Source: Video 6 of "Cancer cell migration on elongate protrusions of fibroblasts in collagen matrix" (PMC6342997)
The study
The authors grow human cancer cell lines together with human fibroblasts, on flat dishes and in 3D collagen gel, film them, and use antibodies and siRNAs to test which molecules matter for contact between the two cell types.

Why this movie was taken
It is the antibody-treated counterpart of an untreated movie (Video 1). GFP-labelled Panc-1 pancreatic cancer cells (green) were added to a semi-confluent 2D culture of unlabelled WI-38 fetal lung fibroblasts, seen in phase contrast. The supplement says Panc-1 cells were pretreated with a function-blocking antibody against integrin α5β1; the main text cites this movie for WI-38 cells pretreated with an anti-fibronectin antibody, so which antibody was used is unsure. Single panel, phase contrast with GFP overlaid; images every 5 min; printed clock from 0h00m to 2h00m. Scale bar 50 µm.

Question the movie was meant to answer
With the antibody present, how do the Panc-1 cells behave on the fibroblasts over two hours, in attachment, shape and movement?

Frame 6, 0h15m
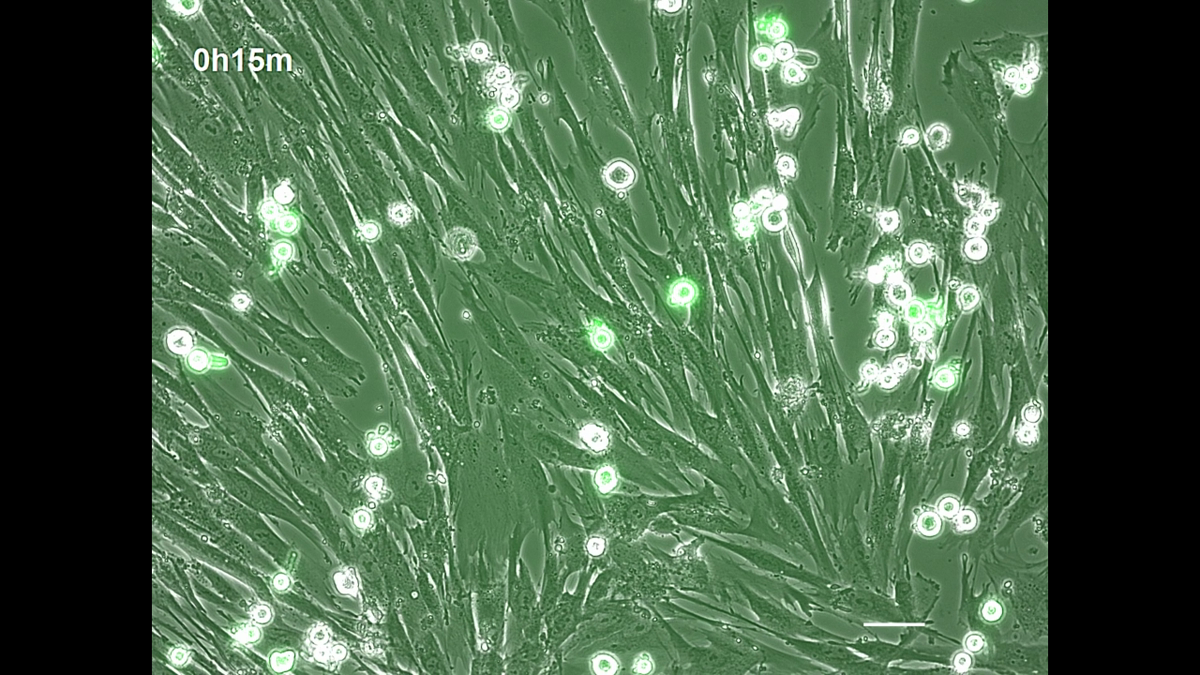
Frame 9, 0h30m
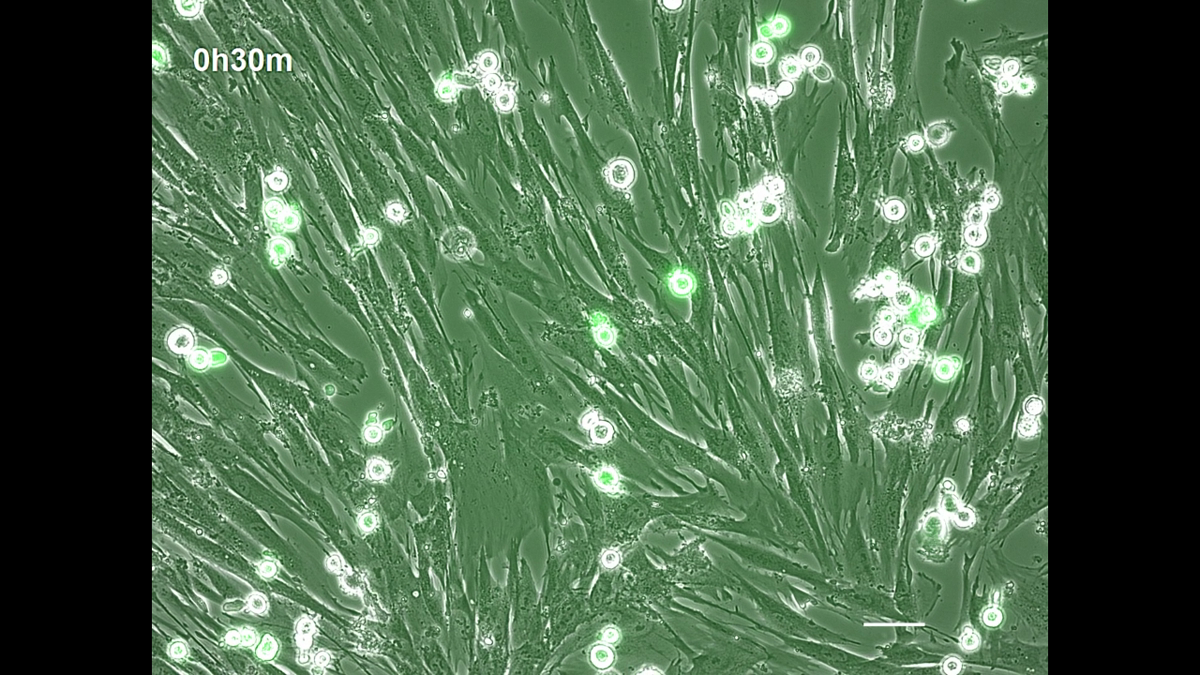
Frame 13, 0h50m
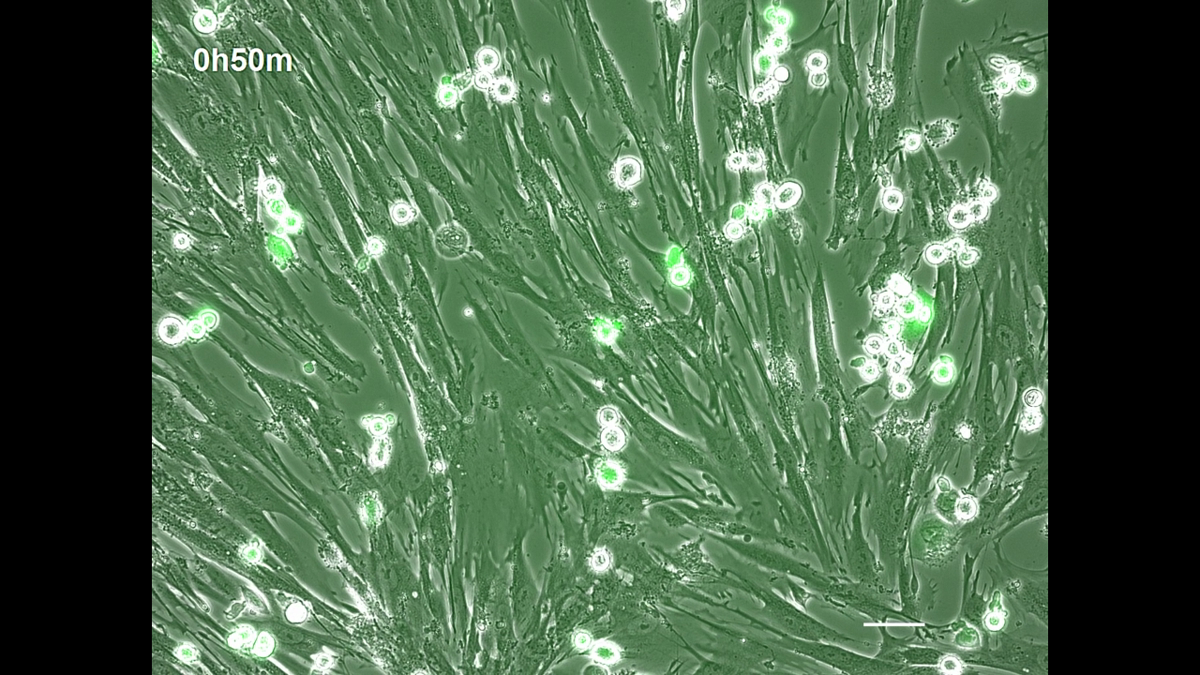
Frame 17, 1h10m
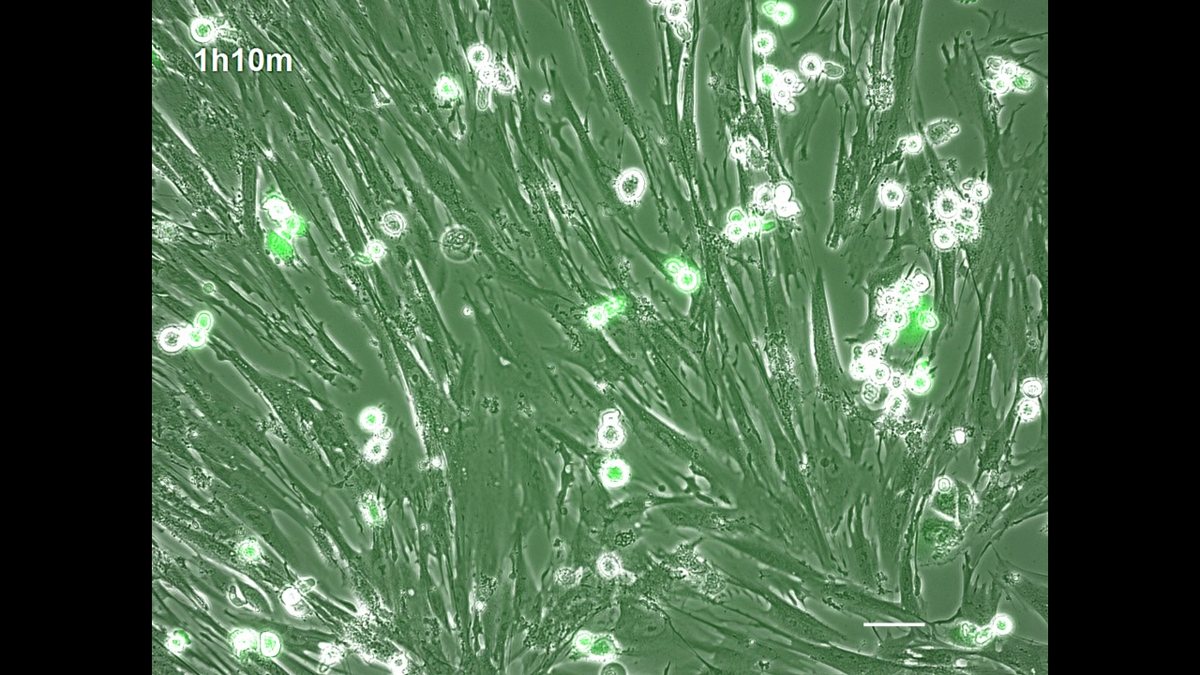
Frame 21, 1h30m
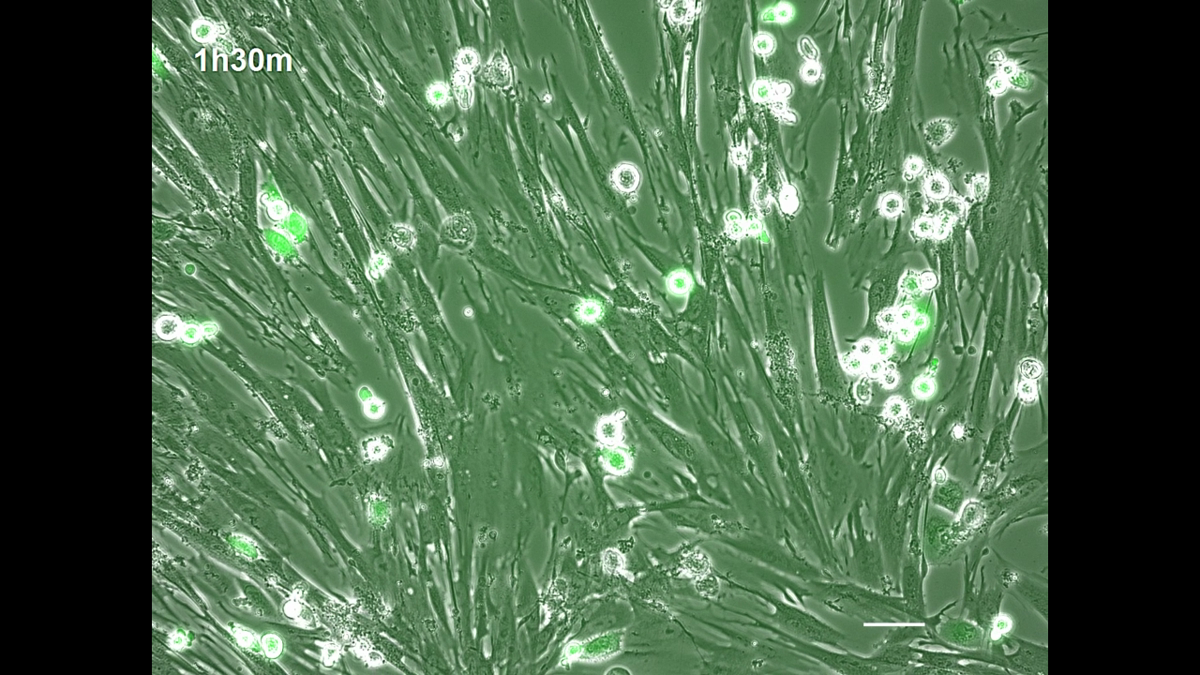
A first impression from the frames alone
A small GFP-positive body, probably a shed bleb or cytoplast, travels far along the fibroblast axis in jumps. Seen: a small GFP-positive sphere separates from the lobed cell by about 0h25m. What looks like the same body reappears progressively farther toward the upper left until about 1h15m, roughly parallel to the fibroblasts. By eye the path is well over 100 µm. It is uneven: near rest at 0h40m-0h50m and 0h55m-1h05m, with jumps of tens of µm between. A small bright speck left of centre stays fixed throughout, so stage drift does not explain it. Inference: it could be a loose fragment rolling in fibroblast grooves, cargo moved on fibroblast dorsal surfaces, or a self-propelled anucleate fragment. Earlier notes mention only its appearance. Passive transport is the likeliest explanation, but the direction and the stop-and-go pattern deserve tracking.

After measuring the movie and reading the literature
A shed cancer-cell fragment drifts along the fibroblasts
In the antibody-treated culture one small green sphere, about 8 µm across and probably a pinched-off bleb of a cancer cell, travelled about 174 µm along the direction of the fibroblasts in 50 minutes in irregular jumps, then stuck in one place for the last 40 minutes; it may be a loose fragment being carried and caught, but what moved it was not shown.

What moved the body is not established: flow could not be measured, and the one available test of a shared current came out against it. The event is one body in one movie.

When Panc-1 cells are kept from gripping fibroblasts they stay round and throw out large blebs. One such cell, left of centre, wears a crown of lobes at 0h20m. Five minutes later the crown is smaller and a separate GFP-containing sphere lies some 35 µm away. Pinch-off falls between frames, so shedding is likely but unseen.

The sphere is found on its path in 19 of 19 frames from 9 to 27, always a phase-bright ring with a green core about 8 µm across. In 50 min it covers 174 µm net of 188 µm travelled, toward the upper left, in steps of 3 to 38 µm. Nine of 11 steps lie within 3-11° of the local fibroblast axis, though that axis barely changes along the path. The fibroblast layer shifts by only about 10 px. The first reader was right about distance, direction and unevenness. Two details change: the second pause is a single interval, and the sphere stays lodged in view for the last 40 min.

The stops are informative: one is beside a fixed bright speck, with a small backward slip, and the last is at the tip of a groove. This suits a loose particle carried and caught. Of 15 loose bodies in the left third that moved over 15 µm, 8 headed within 45° of the sphere's course and 1 opposite. But their steps do not rise and fall with the sphere's (Spearman -0.25, p = 0.45), their mean drift is far slower, and the neighbour that moved 92 µm later spread and showed GFP, so it may have crawled. I keep passive carriage with capture as best, at about 60%.

An active fragment remains possible. Blebbisomes, bleb-derived bodies of about 10 µm, are released by cancer cells and move on their own. Those show persistent blebbing and mitochondria and lack a nucleus; here the sphere looks round, its contents are untested, and 5-min sampling could miss blebbing.

The source paper reports adhesion and elongation; the passages, Figs 4 and 7 and supplements S4 and S5 do not mark this body. No similar traveller was seen by eye in 2 other movies, where detection was poor. It is a real, single event of a known kind; fast imaging, a nuclear dye and beads would settle it.

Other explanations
1. Self-propelled anucleate fragment (blebbisome-like), about 17%. For: straightness 0.93, faster than other bodies, size in the blebbisome range, no timing shared with neighbours. Against: no visible shape change or blebbing, backward slip in a pause, complete arrest for 40 min; 5-min sampling would miss fast blebbing.
2. Carried on the fibroblast dorsal surface, about 13%. For: axis alignment, 9 of 11 steps. Against: jumps of at least 7.7 µm/min exceed typical surface flow of about 1-3 µm/min (general knowledge, not measured here); fibroblast texture moves 10 px or so in all.
3. Several different particles, about 4%. Against: one candidate on the path in 19 of 19 frames, constant size and look.
4. Pure Brownian motion, about 2%. My estimate for a free 8 µm sphere is about 7 µm rms per axis per 5 min and 32 µm in 50 min, against 174 µm.
5. Stage drift or display artefact, below 1%; frames 1-3 are duplicates and precede the event.
Remainder: unknown. Separately, for origin only: a small cell or apoptotic body not born from the lobed cell, about 20%.

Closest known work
Nearest, PMC11906356 (opened, passages): blebbisomes, bleb-derived bodies averaging 10 µm, released by cancer cells and fibroblasts, motile independently of cells. Same: size and likely bleb origin. Differs: marked continuous blebbing, mitochondria and absent nucleus were shown there, none here; Panc-1 is not among its listed lines. Left as new: only one tracked path of 174 µm along a fibroblast layer, cause unknown.
PMC12540046 (opened): commentary on it; motility may reflect both intrinsic blebbing and environment.
PMC4484459 (not opened, abstract): large oncosomes, 1-10 µm, shed from blebs; concerns cargo, not transport.
PMC6461924 (not opened, abstract): tumour cell blebbing and vesicle shedding by video microscopy.
No paper found that tracks such a body along fibroblasts; the search covers titles and abstracts only.

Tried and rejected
Shared-timing test of sphere against loose bodies: no correlation, against a uniform current. Phase-to-GFP offset as a speed gauge: mostly near or below 1 px moving or resting, uninformative. Automated search for similar bodies in Videos 1 and 2: not specific enough to count. Field-wide streaming: mean drift only about 0.4 µm per 5 min per axis, and Video 1 gives a similar spread of net displacements. Blob tracks cap steps at 18 px, so they miss fast bodies, and detections in clumps may jump. Two control-tracking runs failed and were redone.

